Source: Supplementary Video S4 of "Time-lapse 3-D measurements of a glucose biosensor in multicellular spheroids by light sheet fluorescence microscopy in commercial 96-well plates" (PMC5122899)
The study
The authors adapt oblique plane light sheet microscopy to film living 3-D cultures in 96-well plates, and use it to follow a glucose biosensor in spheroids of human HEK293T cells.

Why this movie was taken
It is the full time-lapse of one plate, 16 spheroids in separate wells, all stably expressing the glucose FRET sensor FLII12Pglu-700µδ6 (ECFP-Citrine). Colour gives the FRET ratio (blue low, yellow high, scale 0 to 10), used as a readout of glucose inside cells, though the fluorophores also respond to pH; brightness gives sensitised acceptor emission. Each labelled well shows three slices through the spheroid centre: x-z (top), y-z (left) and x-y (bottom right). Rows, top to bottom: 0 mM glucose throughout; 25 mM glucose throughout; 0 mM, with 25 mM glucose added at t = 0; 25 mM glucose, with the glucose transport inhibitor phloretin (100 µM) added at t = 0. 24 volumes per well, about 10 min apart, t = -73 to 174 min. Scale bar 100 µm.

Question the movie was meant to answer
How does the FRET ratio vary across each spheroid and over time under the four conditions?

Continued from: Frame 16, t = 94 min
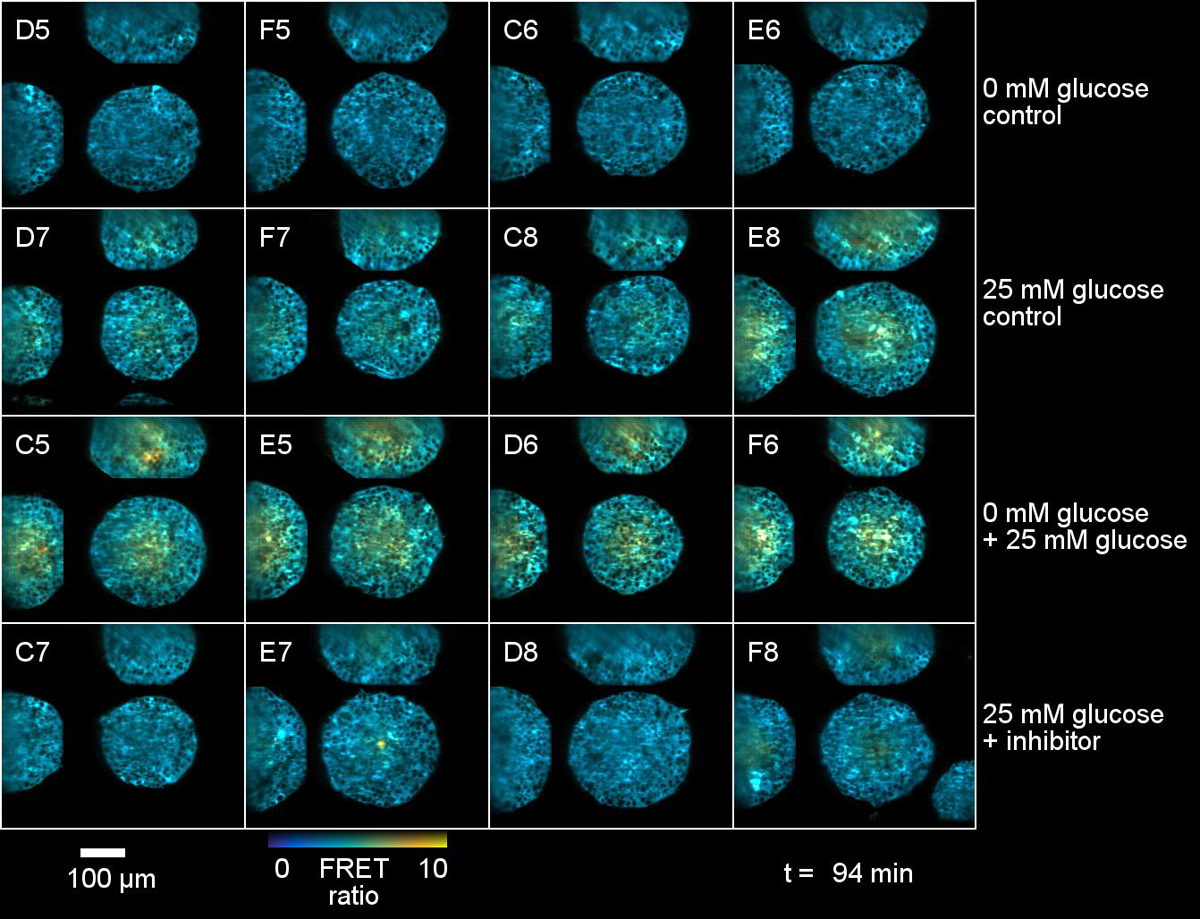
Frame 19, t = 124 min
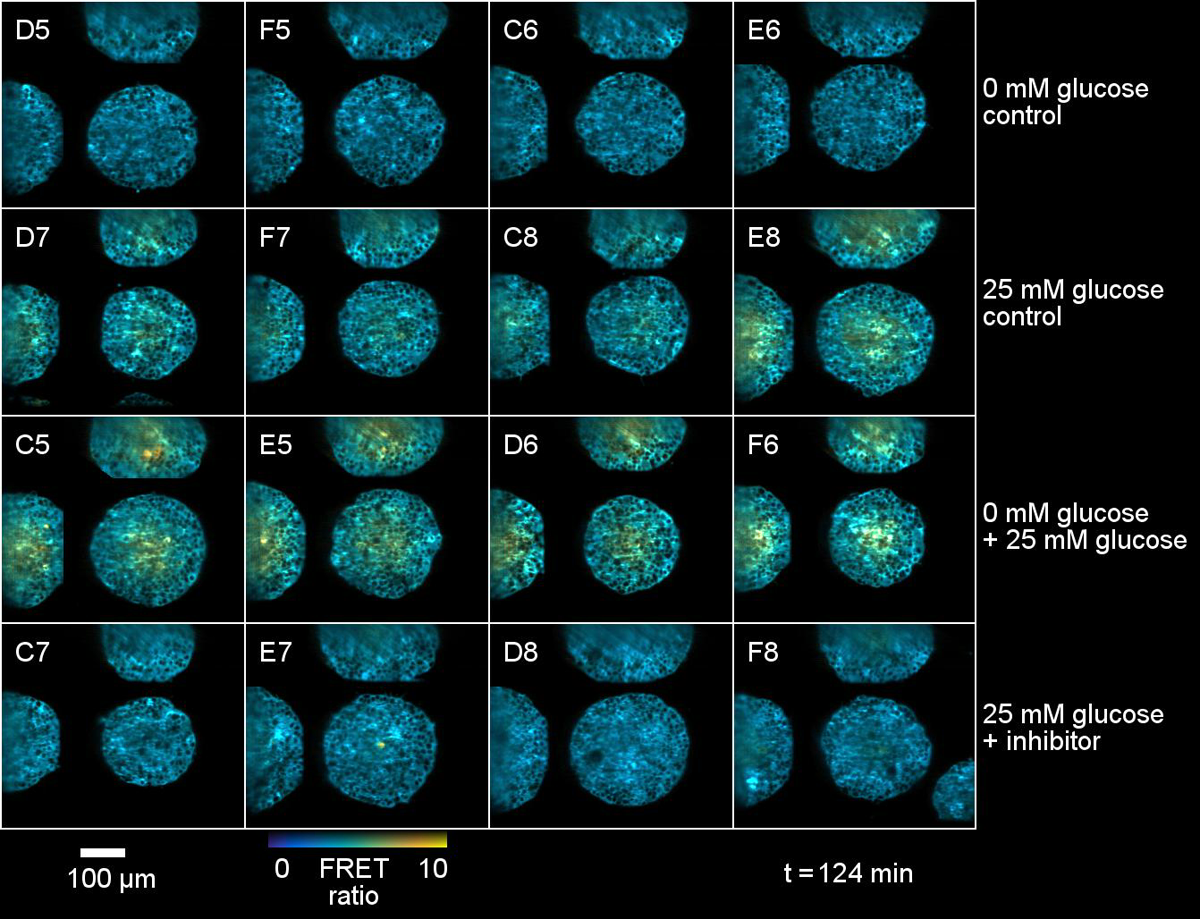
The last phloretin-treated core is emptying. F8's core fades in all three slices until it is only slightly above the starved level. The cells around E7's spot also sink a little further. F8 took about two hours where D8 took about one, probably because its core cells phosphorylate glucose more slowly or started with more. Slow phloretin entry could contribute, and a pH change cannot be excluded. E7's spot dims at 104 min, when the x-y outline is widest, and is back by 114 min, again without its neighbours, so it still looks like a few unresponsive cells crossing the slice. In refed D6 a similar high-ratio cluster shows at 104 min and is gone by 114 min, so such cells do not require phloretin.

The refed spheroids keep high cores for over an hour after filling, while their outer cells drift slightly lower, consistent with faster use at the rim. C5's core stays at its reduced level without regaining its earlier peak, about level with the other refed cores, so it has settled. E8 keeps its core without drug and the glucose-free cells stay low, so F8's fall is not plate-wide drift.

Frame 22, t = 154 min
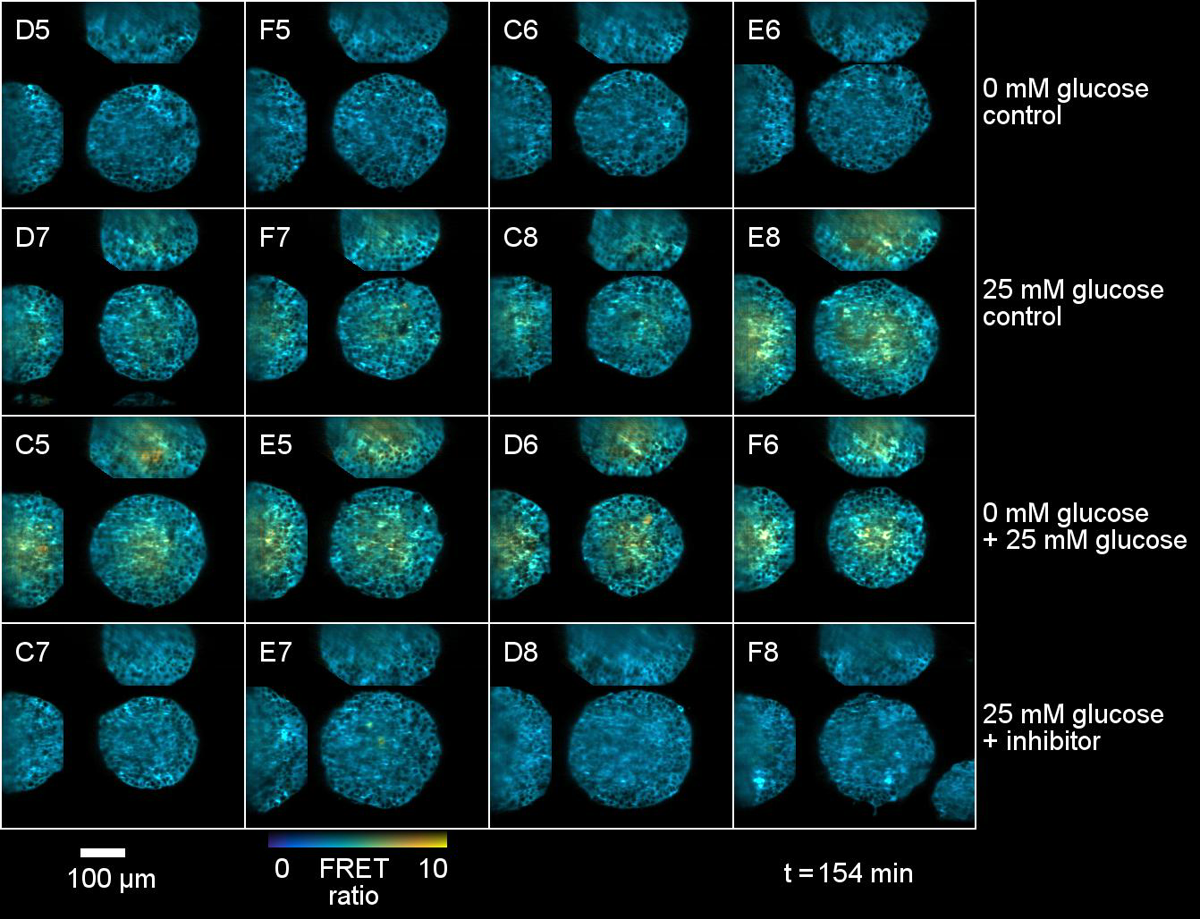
The phloretin-treated spheroids have settled at their floor. F8's core has now almost merged with its surroundings in all three slices, so C7, D8 and F8 read close to the glucose-free wells throughout. With no sign of recovery, the block is probably still keeping GLUT entry below what hexokinase can consume. The core-high pattern disappears when entry is blocked and appears when starved spheroids are fed, so it depends on glucose supply and is not a fixed optical feature. A pH gradient driven by glycolysis would depend on supply too, so that remains open.

E7's spot fades through 144 min and at 154 min is faint, with a second pale one beside it. The x-y outlines in several wells are wide again, so a shifted slice is likelier than late emptying. D6's high-ratio cluster, first seen at 104 min, is back from 134 min as its own outline widens, so it has probably re-entered the slice.

The refed spheroids and E8 otherwise hold their cores, and the glucose-free cells stay low: supply and consumption look balanced.

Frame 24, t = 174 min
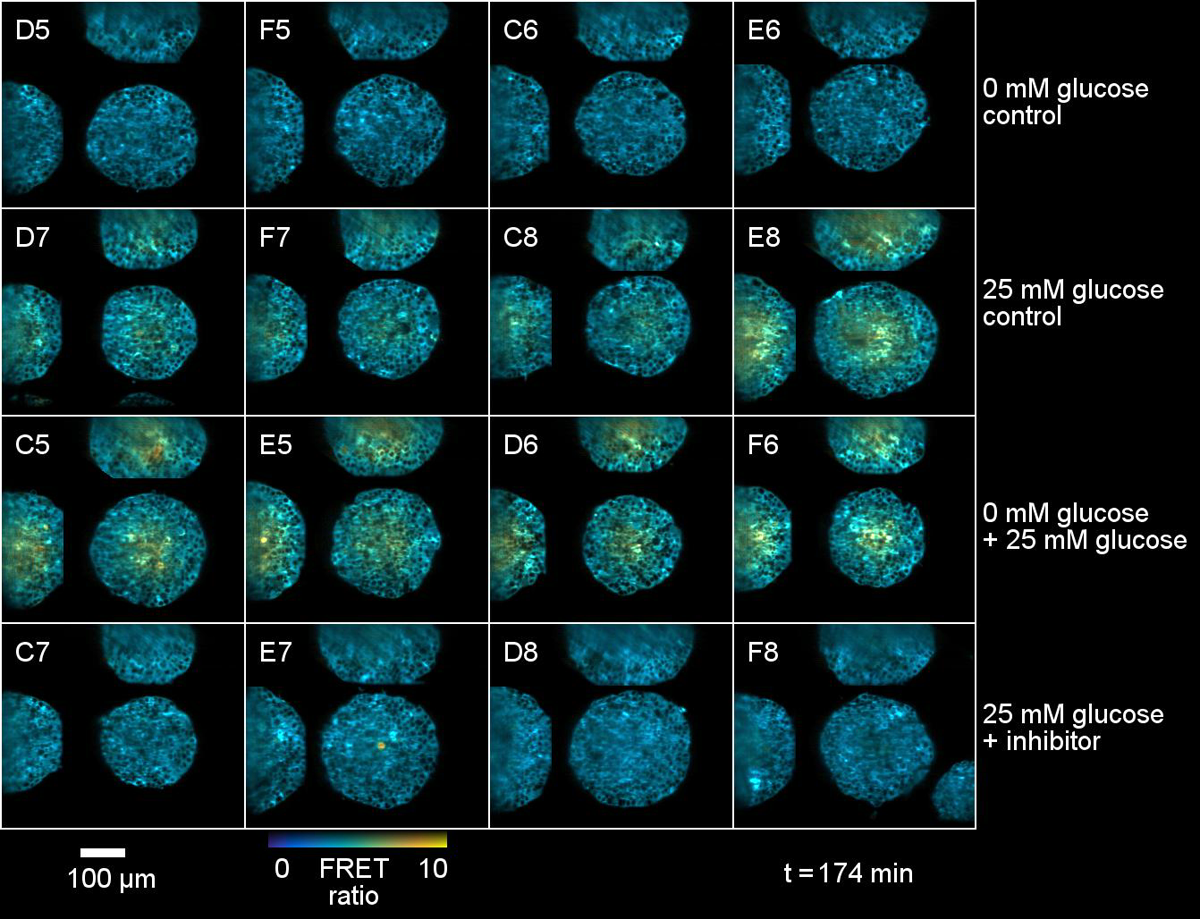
The spheroids end the recording in steady states set by the balance of GLUT entry and glucose use. With phloretin present, C7, D8 and F8 stay as low as the glucose-free wells for another 20 minutes, so the cells show no sign of escaping the block. E7's small spot is back to a high ratio at 164 and 174 min while its neighbours stay low, and D6's cluster is gone by 174 min as its x-y outline changes. Both fit unresponsive or inactive cells moving through the slice better than local refilling or emptying.

The refed spheroids keep high cores and lower rims almost three hours after feeding. Their cores still exceed those of D7, F7 and C8, which have had the same 25 mM glucose throughout; only E8 matches them. Starvation may have left their core cells consuming glucose more slowly, but differences in pH or between spheroids could also explain it.

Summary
HEK293T cells take up glucose through GLUT carriers and hexokinase consumes it, so the sensor reports the balance between entry and use, with pH as a possible confounder. From -73 to -23 min, glucose-starved spheroids read uniformly low. Fed spheroids read higher, most strongly in the cores of the four largest, E8, E7, D8 and F8, and all drift down somewhat before any drug. At 4-14 min even untouched fed wells rise briefly, so the first readings after the additions include a plate-wide disturbance.

After 25 mM glucose was added, starved spheroids rose slightly by 4 min and clearly by 14 min, rim and core together. By 24 min the core led in all four. Outer cells then declined through 54 min while cores stayed high, and this pattern persisted to 174 min. C5's core peaked at 74-84 min and then settled back.

After phloretin, fed spheroids lost signal, probably because hexokinase drained glucose that GLUTs no longer replaced. Rims were near their floor by 24-44 min. C7 was near starved levels by 24 min, D8 by 54-64 min, and F8's core only by about 124-154 min. E7 fell too, except for one small cluster. Glucose-free controls stayed low, and E8 kept its core.

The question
The movie answers this clearly for the pattern of the ratio, but only partly for its cause. Without glucose, the ratio is low and uniform throughout (-73 to 174 min). With constant glucose, it is higher and usually greatest in the core, but spheroids differ: E8 is strong and C8 weak. Glucose addition raises the whole spheroid, then leaves a high core and lower rim (compare -23 with 84 and 174 min). Phloretin lowers the rim first and then the core, to near glucose-free levels (84, 124 and 174 min). Small or early changes must be read against the pre-drug drift and the rise at 4-14 min in untreated wells. The movie cannot separate glucose from pH, although the purified sensor is reported to be largely unaffected by pH (PMC6879884), which favours glucose. Four spheroids per condition limit comparisons.

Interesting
1. Core cells read higher than rim cells, opposite to simple diffusion with consumption. The pattern appears after feeding and disappears under phloretin, so it is not a fixed optical effect. Slower core glycolysis could explain it, as could pH. I am confident of the pattern, not the cause. Test: a glucose-insensitive ECFP-Citrine control, a pH sensor and hexokinase inhibition.

2. Before any drug, the eight fed spheroids split by size: the four above about 260 µm have strong cores, the four at or below 250 µm weak ones. Refed spheroids break this rule. D6 and F6, only about 240 µm across, end with cores near 5.5, against about 4.7 in D7, F7 and C8. In fed spheroids, core cells may slow their glucose use only beyond some depth; starvation may slow phosphorylation or raise GLUT at the membrane at any size. Moderately sure, with so few spheroids. Test: vary size and starvation time separately, and measure uptake and hexokinase activity.

3. E7's cluster stays high for almost three hours in phloretin, apart from dips that follow shifts of the slice. It already stood out before the drug, and refed D6 has a similar one. Its cells may be inactive or dead, or have a sensor that no longer follows glucose. Fairly sure it is real, unsure why. Test: a viability dye, and glucose removal while tracking the cluster in full volumes.

